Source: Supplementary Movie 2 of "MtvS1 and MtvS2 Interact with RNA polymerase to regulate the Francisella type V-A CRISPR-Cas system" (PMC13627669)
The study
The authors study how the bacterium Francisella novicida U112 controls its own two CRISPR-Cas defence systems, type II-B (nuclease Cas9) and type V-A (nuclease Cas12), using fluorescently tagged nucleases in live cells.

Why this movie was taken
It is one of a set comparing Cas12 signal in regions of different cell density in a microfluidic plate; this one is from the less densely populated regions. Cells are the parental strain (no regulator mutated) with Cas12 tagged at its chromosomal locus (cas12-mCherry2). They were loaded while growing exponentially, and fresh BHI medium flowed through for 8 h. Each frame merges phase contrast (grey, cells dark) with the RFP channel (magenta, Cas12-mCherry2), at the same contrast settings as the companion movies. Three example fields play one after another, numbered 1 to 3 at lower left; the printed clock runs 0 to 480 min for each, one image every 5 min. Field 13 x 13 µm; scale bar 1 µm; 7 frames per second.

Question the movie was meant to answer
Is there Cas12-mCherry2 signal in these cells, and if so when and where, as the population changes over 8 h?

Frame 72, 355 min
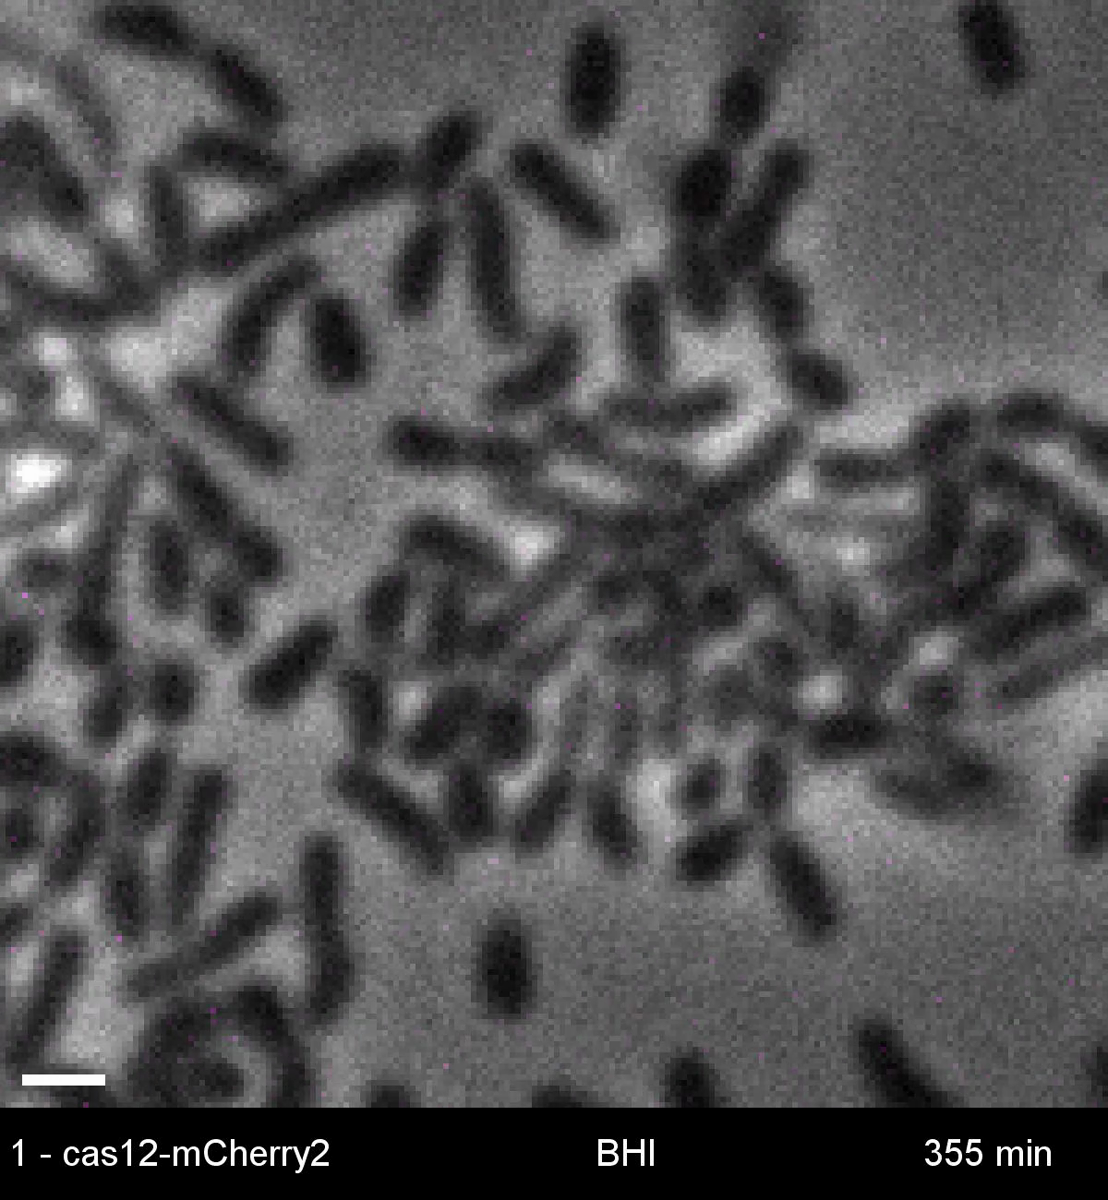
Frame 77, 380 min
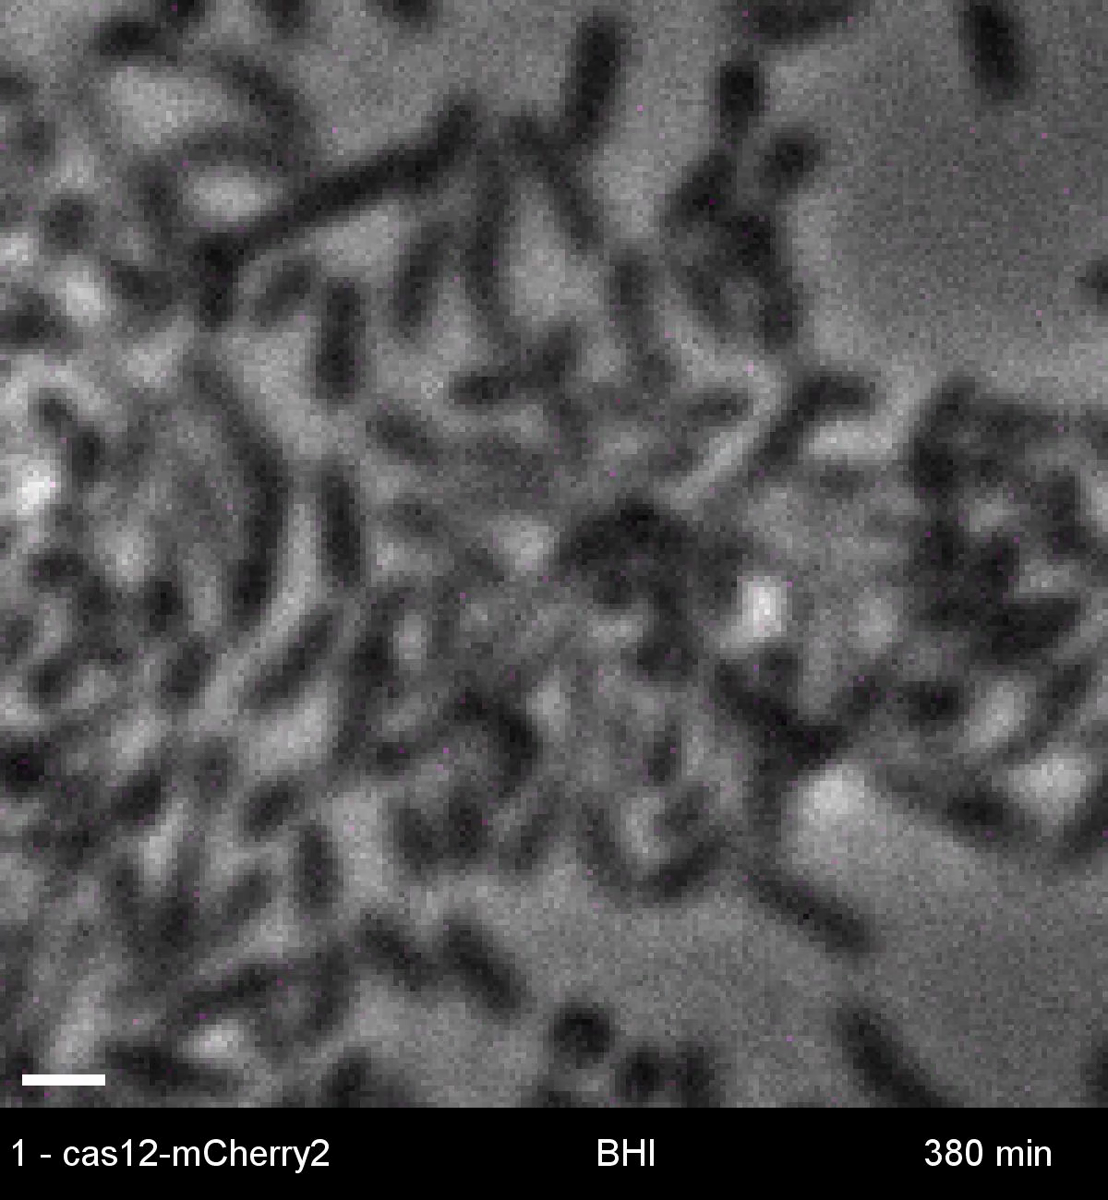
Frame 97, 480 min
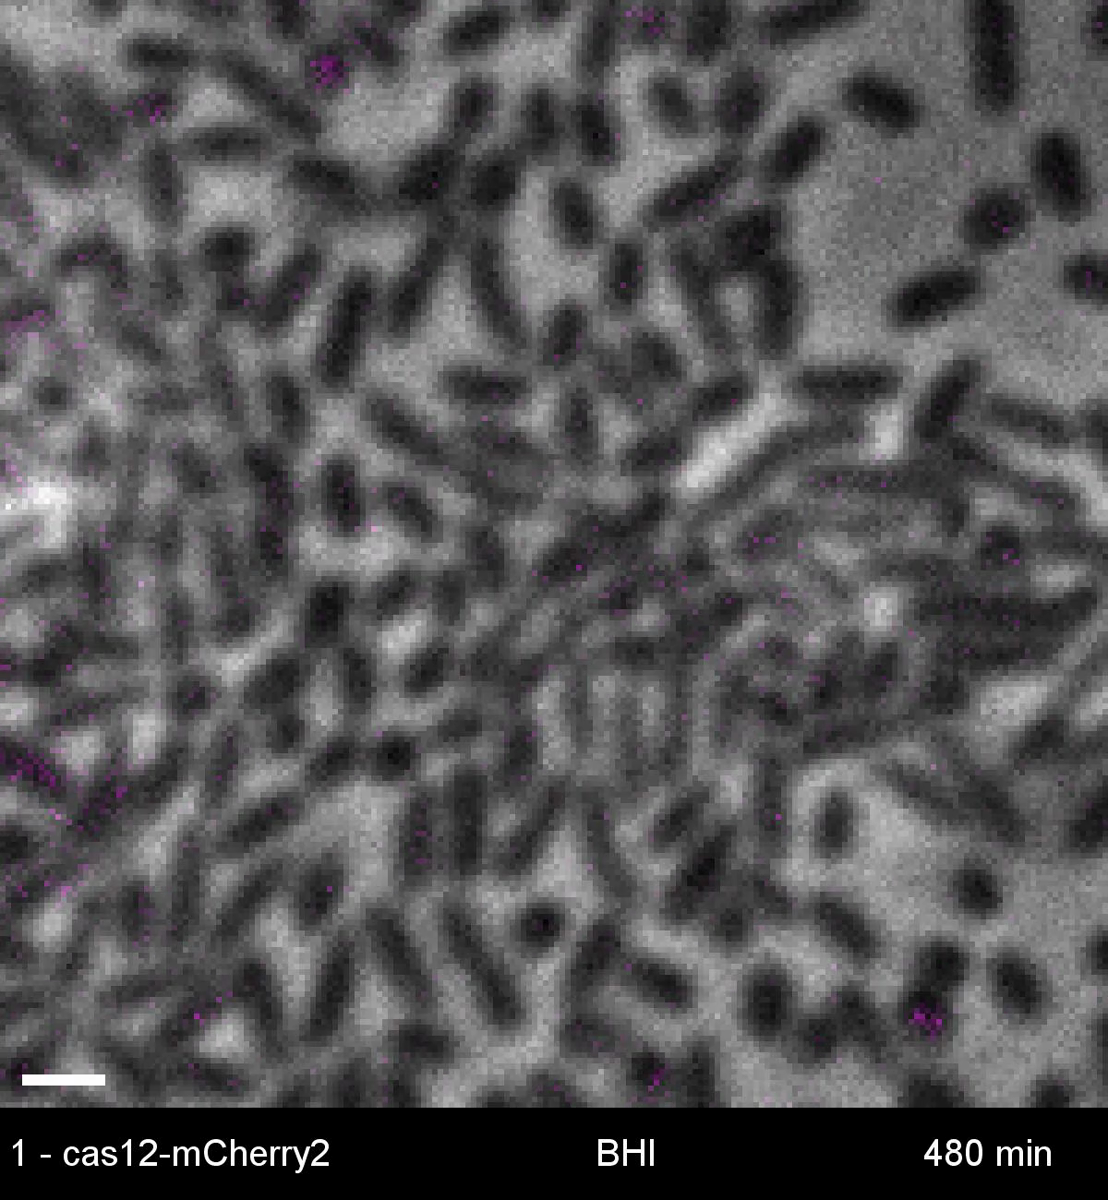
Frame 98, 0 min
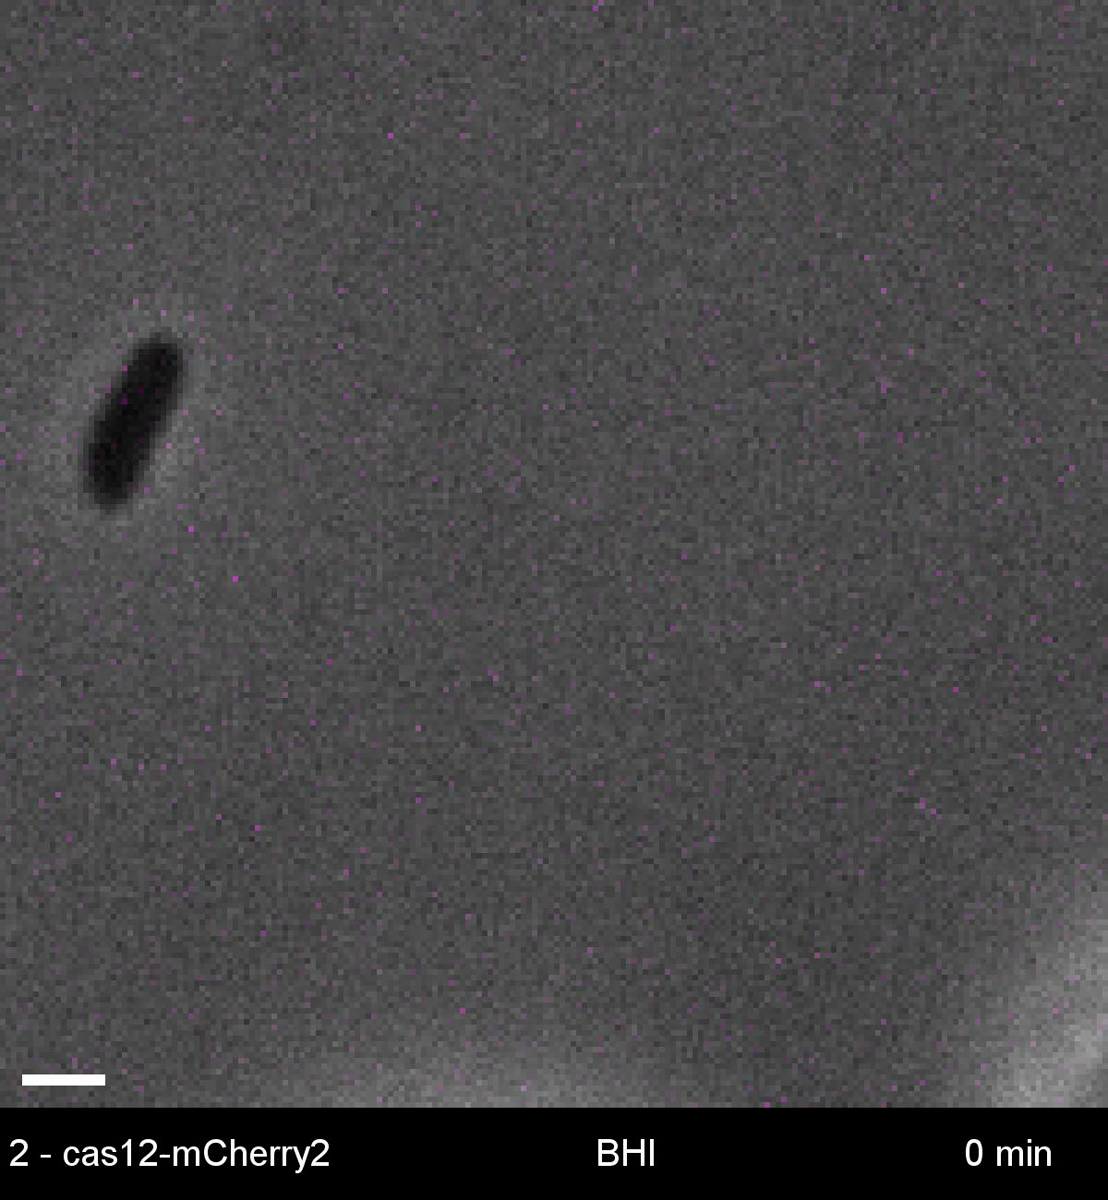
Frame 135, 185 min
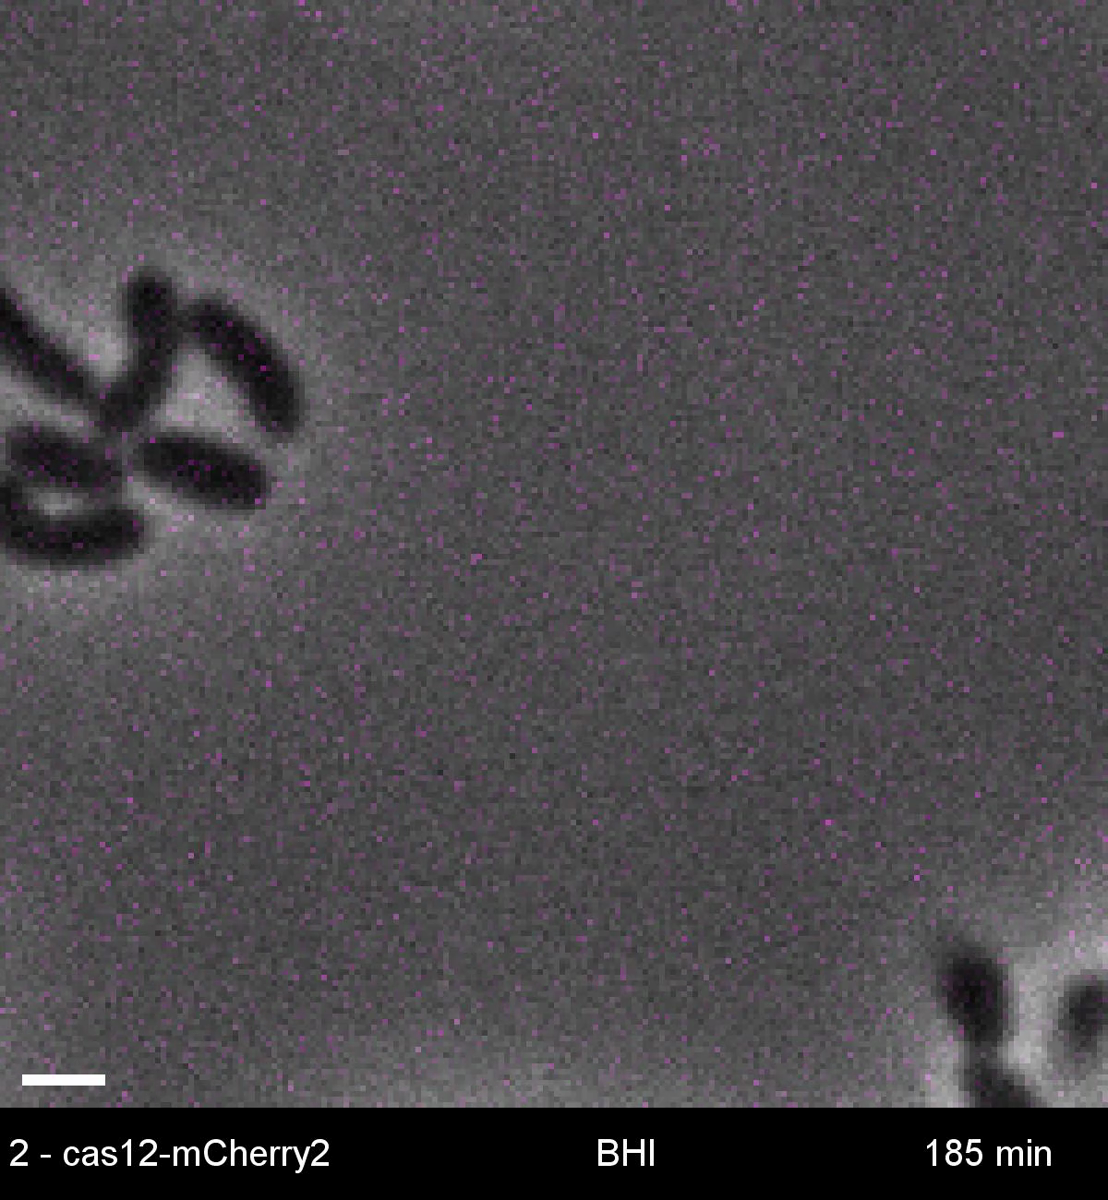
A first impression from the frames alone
Growth stalls at nearly the same clock time in all three fields, before any Cas12 is visible, although fresh BHI is meant to be flowing. Seen: separate rods go from doubling in about an hour to barely lengthening by about 380-405 min, in fields with very different cover. Persistent Cas12-mCherry2 marks follow at about 405-420 min. Lack of space cannot explain this in field 3, where much ground is still open. Inference: a device-wide change, such as depletion, waste or a secreted product, stops growth and may also raise Cas12. Reduced dilution alone would raise a pool slowly. mCherry2 maturation delay means synthesis may begin nearer the stall than the glow suggests.

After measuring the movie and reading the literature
Bacteria slow their growth as Cas12 glow appears
In a chamber said to receive fresh medium throughout, 88 of 116 short tracks of separate bacteria were barely lengthening after 400 minutes, against 4 of 57 at 240-320 minutes and 3 of 41 at 320-360, and the faint Cas12 glow becomes visible at about the same time, so the glow seen in this flow experiment cannot be separated from cells entering a stationary-like state.

Francisella novicida raises Cas12 in stationary phase. This movie is used to show that less crowded cells under flowing BHI stay dark. The first reader noticed that the cells nevertheless stop growing, before any glow.

Slowing is real. By length, 4 of 57 tracks were slow at 240-320 min, 3 of 41 at 320-360, 9 of 18 at 360-400 and 88 of 116 after 400. On open ground it was 3 of 54 at 240-360 and 12 of 16 after 400, all 16 in fields 1 and 3. Field 2 slows only partly (6 of 14). 'All three fields' therefore holds for slowing, not for a full stop. Cells become short while still dividing.

The claimed order is weaker. Glow becomes lasting at 400-420 min, right after or during the slowing. My earlier area measure put the stall at 330-360, but focus softens then and length says 360-400. The clipped display and a background drop just beforehand make glow onset a matter of visibility.

That drop is unreported. Red background doubles at 65-70 min and falls four-fold at 300-310 in every field, matching the authors' medium-switch programme though the label reads BHI throughout. A well change or restart of acquisition is likely; which one is unknown. Since 38 of 41 tracks still elongate at 320-360, an abrupt switch to spent medium is unlikely, but slow loss of supply is not excluded.

Other movies partly support a biomass-dependent cause. With little biomass, 6 of 24 late tracks are slow in Movies 5 and 7, though these cells have a different history and Movie 7 field 3 is slow (4 of 6). Movie 1's testable field goes from 5 of 30 to 12 of 18. In Movie 4, mtvS1 nonsense cells go from 2 of 15 to 38 of 59 with no visible Cas12, yet at a third of the cover, and open-ground tracks in one field keep growing (1 of 4 slow). The last points count against a simple biomass rule.

I favour a stationary-like transition as population outruns supply, at about 50%; depletion, oxygen, a secreted factor and a 300-min supply event remain unseparated, so the first reader's cause cannot be told from this movie.

The paper reports arrest with Cas12 in imposed spent medium but, in what I could read, not this slowing; main Fig. 4a-b could not be opened. Nutrient exhaustion despite flow is known elsewhere (PMC13059767). What remains is a modest caution: the density comparison may be confounded with growth state.

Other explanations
1. Supply event at 300 min (well change, emptying well, weaker flow), about 28%. For: background falls 4-fold at 300-310 min in all 3 fields, the switch time of the authors' programme. Against: 38 of 41 tracks still elongate well at 320-360, whereas spent medium arrests within about 20-40 min; Movies 5 and 7 mostly grow after their own step. A slow decline after flow loss would fit. An acquisition restart could also cause the step.
2. Secreted heat-labile signal alone, about 8%: the paper's spent medium does arrest growth and raise Cas12; nothing here separates it from depletion.
3. Local crowding, about 6%: not needed for the 12 open-ground tracks; may explain Movie 1's dense fields.
4. Focus/segmentation, about 5%: it did bias the area timing by about 30 min; it does not explain rods unchanged in later sharp frames.
5. Phototoxicity, about 3%: 18 of 24 late tracks in Movies 5 and 7 grow with the same 5-min imaging.
6. Cas12 stops growth: disfavoured, not excluded; 38/59 tracks slow in Movie 4 with no Cas12 on display. Brightness versus growth gives no clear relation.

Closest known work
Nearest opened: PMC13627669 (source; passages): growth arrest plus Cas12 in imposed spent medium, and Cas12 up in stationary phase, in the same strain. New here: only that slowing also occurs in nominally fresh flow, around when Cas12 becomes visible. PMC13059767 (opened, passages): P. aeruginosa depletes nutrients along slow-flow channels and dense channels deplete the medium until cells cannot grow; same principle, different species, defined poor medium, no CRISPR. Not opened, abstract only: PMC9719910 (E. coli growth changes at once on fresh/spent switches); PMC5179492 (quorum sensing raises cas expression in Serratia).

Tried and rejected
Dark-pixel cover as growth measure in the main movie: confounded by settling, focus and changing phase background. Area rates as the timing measure: biased early, replaced by length. Logistic stall fit: failed for Movie 4 field 1, weak for main field 2. Movie 4 colony area: label jumps (by about 160 min in field 1, after about 320 in fields 2 and 3). Growth versus brightness: mag 4-8 cells -0.05/h (n=35), dimmer 0.04-0.11, spread too wide. Background steps in Movies 3, 4, 7: untestable, background at display floor. Maturation correction: not possible on clipped video.

